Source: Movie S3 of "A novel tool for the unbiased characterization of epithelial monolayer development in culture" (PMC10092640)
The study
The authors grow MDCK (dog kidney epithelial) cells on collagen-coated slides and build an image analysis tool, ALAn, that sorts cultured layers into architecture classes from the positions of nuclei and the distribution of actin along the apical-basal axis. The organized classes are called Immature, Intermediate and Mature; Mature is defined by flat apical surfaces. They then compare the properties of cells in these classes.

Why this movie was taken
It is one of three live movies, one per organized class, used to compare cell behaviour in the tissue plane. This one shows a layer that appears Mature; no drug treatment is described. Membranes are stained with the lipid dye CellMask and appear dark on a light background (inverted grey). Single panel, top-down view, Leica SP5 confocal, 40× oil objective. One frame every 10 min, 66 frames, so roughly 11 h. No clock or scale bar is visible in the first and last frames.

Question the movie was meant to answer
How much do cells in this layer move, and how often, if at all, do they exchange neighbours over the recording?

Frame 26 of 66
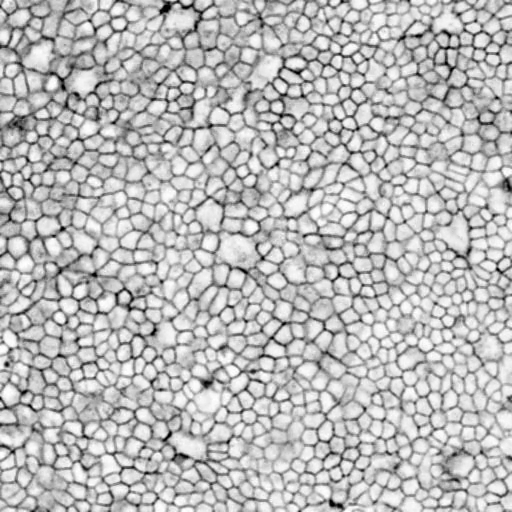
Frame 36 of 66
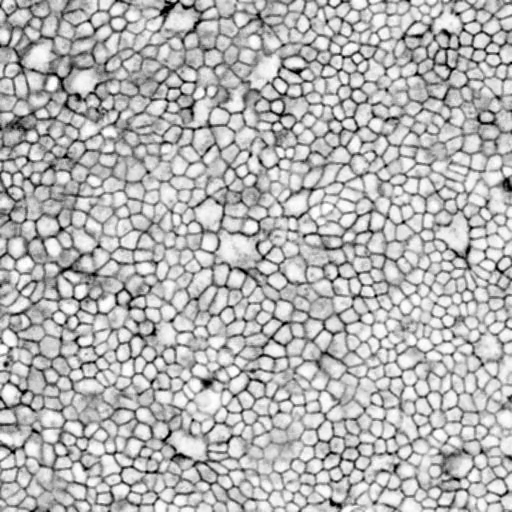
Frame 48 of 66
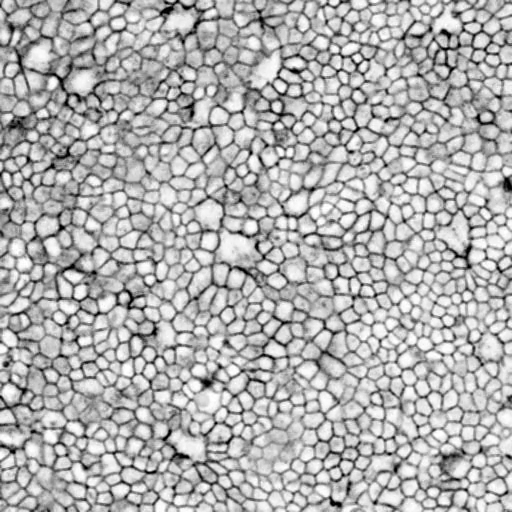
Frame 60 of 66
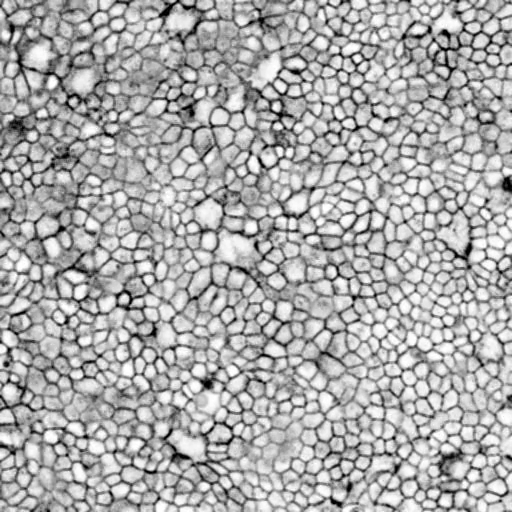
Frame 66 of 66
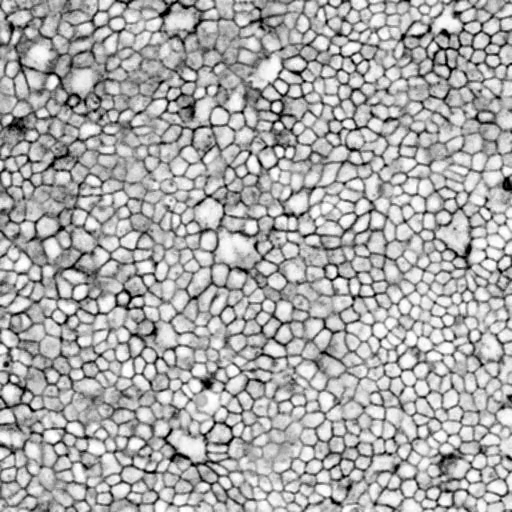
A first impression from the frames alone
All seven clear divisions fall after 5 h 30 min and none before. Seven cells round, pinch and leave two daughters at about frames 34, 39, 45, 55, 60, 61 and 62; none was found in the first half. Even timing would make such a one-sided split unlikely, although the count is small and contrast improves as outlines darken, which biases detection. Candidate causes are recovery from handling or staining, medium change, a permissive local decrease in crowding, or partial synchrony. A jammed sheet that resumes division without flowing would be notable.

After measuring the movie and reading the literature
Crowded kidney-cell sheet divides only late in filming
In an 11-hour film of a very crowded, almost motionless kidney-cell sheet, all seven cell divisions found happen in the second half and none in the first; this is not a contrast illusion, but seven events in one film cannot separate a restart of division from luck.

The movie shows a dense, nearly still MDCK sheet of about 1150 cells. The first reader saw seven divisions, all after frame 33, and worried that darkening outlines had hidden earlier ones.

The tests that would show a cause are missing: there is no second Mature movie, staining time or cell-cycle marker, and the one usable control, the Intermediate movie, speaks against a general pause. What follows separates the seen from the untested.

Seen: 7 of 7 detected divisions come late. After local contrast equalisation, a search for new membrane lines returned as its seven strongest hits exactly these events, at about frames 35, 39, 45, 54, 60, 61 and 61; the next was a rosette. A separate region-splitting search shows the same seven. None of the 28 strongest early hits is a division, apart from the start of the frame-35 event. When the seven were pasted into random places in frames 8-27 at local contrast, 98 of 98 copies were detected, and they also survive added noise and blur. Contrast bias is therefore not the reason, though my scoring was not blind.

Even timing would give so late a start with a chance of about 0.006, but the cut was chosen after looking. The Intermediate movie divides from frame 3, about seven times in each half; the contrast with Mature is borderline (p = 0.038 or 0.061). The Immature movie could not be scored.

Untested: the cause. Easing of crowding is not supported; cell number does not fall, and local density fell noticeably at only one of seven sites. Four of seven mothers were already large at the start, which I read as late in the cell cycle, but two grew over hours and one could not be tracked, so the mothers give mixed evidence. The nearest paper, PMC7617330, shows dense MDCK holding cells in G2 for hours, but releases them within 1-2 h of a mechanical trigger and not at contact-inhibited density. A brief hold after handling and plain chance are about equally likely. Dividing while jammed is itself known (PMC13691091).

The source paper measures neighbour exchange, correlation and density, and neither its text, Figs 4, 6 and 7, nor Supplemental Fig. 2 counts or times divisions here. For its own question, seven divisions are a minor, uncounted source of local rearrangement, confined to the second half (inference). Replicate Mature movies with a cell-cycle reporter and known staining time would settle it.

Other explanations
1. Chance clustering of rare residual divisions (about 40%). For: 7 events, post hoc cut, one movie, one of many observations made by the first reader. Against: p = 0.006 one-sided, z = 2.58, even timing in Intermediate (p = 0.038 or 0.061). Cannot be excluded.
2. Detection bias from darkening outlines (under 3%). Against: degradation test and 98 of 98 transplanted copies recovered. For: unblinded scoring, one obscured patch.
3. Easing of crowding (under 5%). Against: regions 1129 to 1171, median area 210 to about 199 px; local density from start to just before division changed by 7% or less at 5 of 7 sites and rose clearly at 2 others? No: in exact terms it rose at right (52 to 58) and lower right (42 to 48), changed by 4% or less at four, and fell about 10% at one, lower centre (44.1 to 39.9 per 10^4 px2), which is for it.
4. Synchrony or response to fresh medium (about 10%). For: medium changed every 24 h in the fixed-culture protocol. Against: sites are 84-173 px apart, triplet not unusual; 5.5 h looks too short for G0-to-M (other cell type).
5. Light damage (under 5%): would suppress later division, not earlier (inference).

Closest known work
Nearest: PMC7617330 (opened, passages). Dense MDCK hold cells in G2 via E-cadherin/Wee1 and release them 1-2 h after stencil removal or stretch; sheets above 4,500 cells/mm2 show no early burst. Same: dense MDCK, delayed mitosis. Differs: known mechanical trigger and lower density; here no visible trigger, no density loss, first division at about 5.5 h. What is left as new is only the unexplained late onset in one Mature movie.
PMC9371707 (opened, passages): quiescent keratinocyte sheets divide 24-30 h after serum and are displaced as sheets. Differs: cell type, delay, motion.
PMC13691091 (opened, passages): divisions in high-density MDCK and jammed monolayers, so dividing while jammed is known. Differs: orientation, not onset.
PMC7498264 (opened, passages): centres of large MDCK tissues become almost quiescent. Differs: no restart.
PMC10620154 (search listing only): light prolongs mitosis; not a match for delayed onset.

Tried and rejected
Detection bias: rejected by degradation and transplantation (98 of 98). Time-reversed search as false-alarm control: weaker than the divisions. Apparent early splits at (278,38), (287,18), (265,27): refilling of an out-of-focus patch and a rosette. My first statement that most mothers were large and did not swell: narrowed to 4 of 7, since 2 of 7 grew. Easing of crowding: not supported, one of seven sites excepted. Spatial clustering or tight late burst: not supported. Immature movie with this detector: failed. S4: unusable view. A title search for a classic MDCK contact-inhibition paper did not find it, so it is not cited. Not run: blind second scorer, second Mature movie, cell-cycle reporter.

